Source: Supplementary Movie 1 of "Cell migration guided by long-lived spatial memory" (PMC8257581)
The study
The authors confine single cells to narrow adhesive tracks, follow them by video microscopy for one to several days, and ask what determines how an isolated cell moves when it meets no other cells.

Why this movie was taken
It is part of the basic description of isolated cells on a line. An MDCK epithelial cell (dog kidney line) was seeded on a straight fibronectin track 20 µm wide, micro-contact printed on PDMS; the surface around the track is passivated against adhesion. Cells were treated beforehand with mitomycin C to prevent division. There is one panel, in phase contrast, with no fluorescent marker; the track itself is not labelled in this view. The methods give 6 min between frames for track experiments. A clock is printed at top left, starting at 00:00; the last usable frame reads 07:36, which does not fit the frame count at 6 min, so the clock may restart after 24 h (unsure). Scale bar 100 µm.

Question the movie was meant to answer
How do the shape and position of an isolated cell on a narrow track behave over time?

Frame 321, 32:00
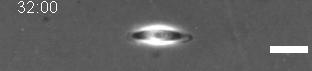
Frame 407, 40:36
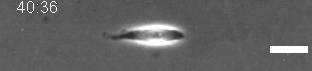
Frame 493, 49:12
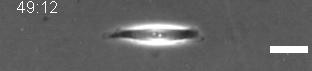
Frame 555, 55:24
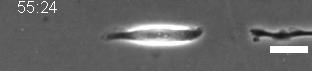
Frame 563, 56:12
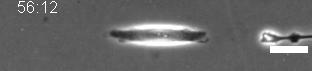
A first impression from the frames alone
One end turns back at the same place for about 37 h while the other limit creeps outward. Seen: the end away from the later neighbour reaches its outermost point by 30:48. It returns to within a few µm of that point at 46:24, 07:12 and 07:36, although the cell lengthens by about 100 µm in between. The opposite limit moves outward slowly over the same period. Inference: a limit tied to the substrate, not to cell length, fits a cell that protrudes readily over track it has already conditioned (deposited matrix, remodelled fibronectin, membrane left behind) and poorly onto fresh track. The notes already raise memory. The new point is that the two borders behave differently, one fixed and one creeping. A printing defect at the fixed border is the main alternative, and nothing visible there settles it.

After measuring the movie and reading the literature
No good evidence for one fixed wall
One end of this one cell hardly exceeds, for 37 hours, a point it reached in a brief lurch of the whole cell, but its ordinary strokes mostly stop short of that point and creep outward at a rate not distinguishable from the other end's.

Two tests that would settle the cause cannot be run here: the fibronectin was not imaged at this limit, and no fresh cell was placed on the track. The result concerns one cell in one movie.

A single MDCK cell stays roughly in place on its track, lengthens over 67 h and repeatedly extends and withdraws both ends. The first reader saw that the left end's furthest reach, set by 30:48, was later only matched. That is real. The left tip reaches 98, 97 and 96 px at 30.8, 46.2 and 67.6 h. At two of three detection thresholds the early record is never broken, while the right record still gains 18-26 µm. Distances were overstated about twofold: Movie 5 shows Movie 2's footage at identical pixel size with a bar twice as long, and Fig. 1d agrees with the longer bar. The cell lengthens by about 60 µm.

A fixed wall on one side is not established. Only 2 of 31 left turns after 30 h lie within about 2.5 µm of the record. The left end's ordinary reach creeps outward, and its slope differs from the right's in 0 of 18 comparisons, although a moderate difference would be missed. The early record comes from a shift of the whole cell: between 28.0 and 30.6 h both ends moved left at nearly constant length, then back. This put the record ahead of the cell's usual reach.

Some measurements go the other way. Left strokes end closer to the limit as time passes, the 46.2 h stroke comes back to almost the same point, and with the excursion omitted one threshold still shows a stall after 46 h. A bootstrap finds the stalled left record improbable, but rejects the right end as well. A flaw in the printed track therefore remains possible; phase contrast shows no mark there, but cannot show fibronectin. A lasting trace of the brief excursion is less likely, since the strip was occupied for under 1 h until 64 h and the supplement puts the footprint edge near 5 h.

Elsewhere, reversal at nearly the same place recurs in Movie 2 and early in Movie 3, and Movie 3's static phase has unequal edges for some hours. Only Movie 2 could be scored throughout, and its limits both creep.

The paper plots what appears to be this cell in Fig. 1d, describes slow spreading and virtual walls moving apart, and tests footprints on conditioned tracks. It does not, in what I read, compare the two limits. The by-products are the scale-bar discrepancy and the swapped captions.

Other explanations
(1) Gap or narrowing of the printed fibronectin at the left limit, about 15%. For: 3 visits agree within about 3 µm, the record is unbroken at 2 of 3 thresholds, and late strokes gather near it. Against: most strokes stop short, and phase contrast shows no mark there (at most 0.8 grey levels); but phase contrast cannot show fibronectin, so it is not excluded.
(2) A lasting border left by the brief 30.8 h excursion, about 6%. For: the paper shows footprints with conditioned tracks; the 46.2 h stroke returns there. Against: occupancy 0.4 h, below the roughly 5 h edge; strokes at 31-46 h did not run freely over the strip already visited.
(3) A real intrinsic difference between the two ends, about 3%: no slope difference found, limited power.
(4) Drift, scale jump, spliced frames or the neighbour, about 1%: drift at most 0.2 px, no duplicate frames; the neighbour is in view only near 44 h and from about 54 h, whereas right-hand creep begins near 19 h.

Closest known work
PMC8257581 (source; opened): same cell and edge traces, reversal at self-made limits that slowly move apart, fibronectin/laminin deposits, conditioned-track test. What is left as new: only unequal left and right limits, which this one cell does not establish.
PMC7153896 (opened): MDA-MB-231 cells reverse repeatedly at the printed ends of short microlanes. Same: repeated reversal at fixed places. Differs: a physical border, motile rather than spreading cells.
Searches returned no paper on unequal limits; openly licensed titles and abstracts only.

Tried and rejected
Drift and duplicate frames: rejected. Visible mark at the limit: none in phase contrast, which does not show fibronectin. Clustering of left turns at the limit: weak overall, stronger late. Difference in creep between the ends: none in 18 comparisons, limited power. Block bootstrap: rejects both ends, not used. New left record in the last frame: threshold 20 only, withdrawn as evidence. Movies 3 and 4: first tracking contaminated by the clock; Movie 3 repaired only early, Movie 4 unscored.

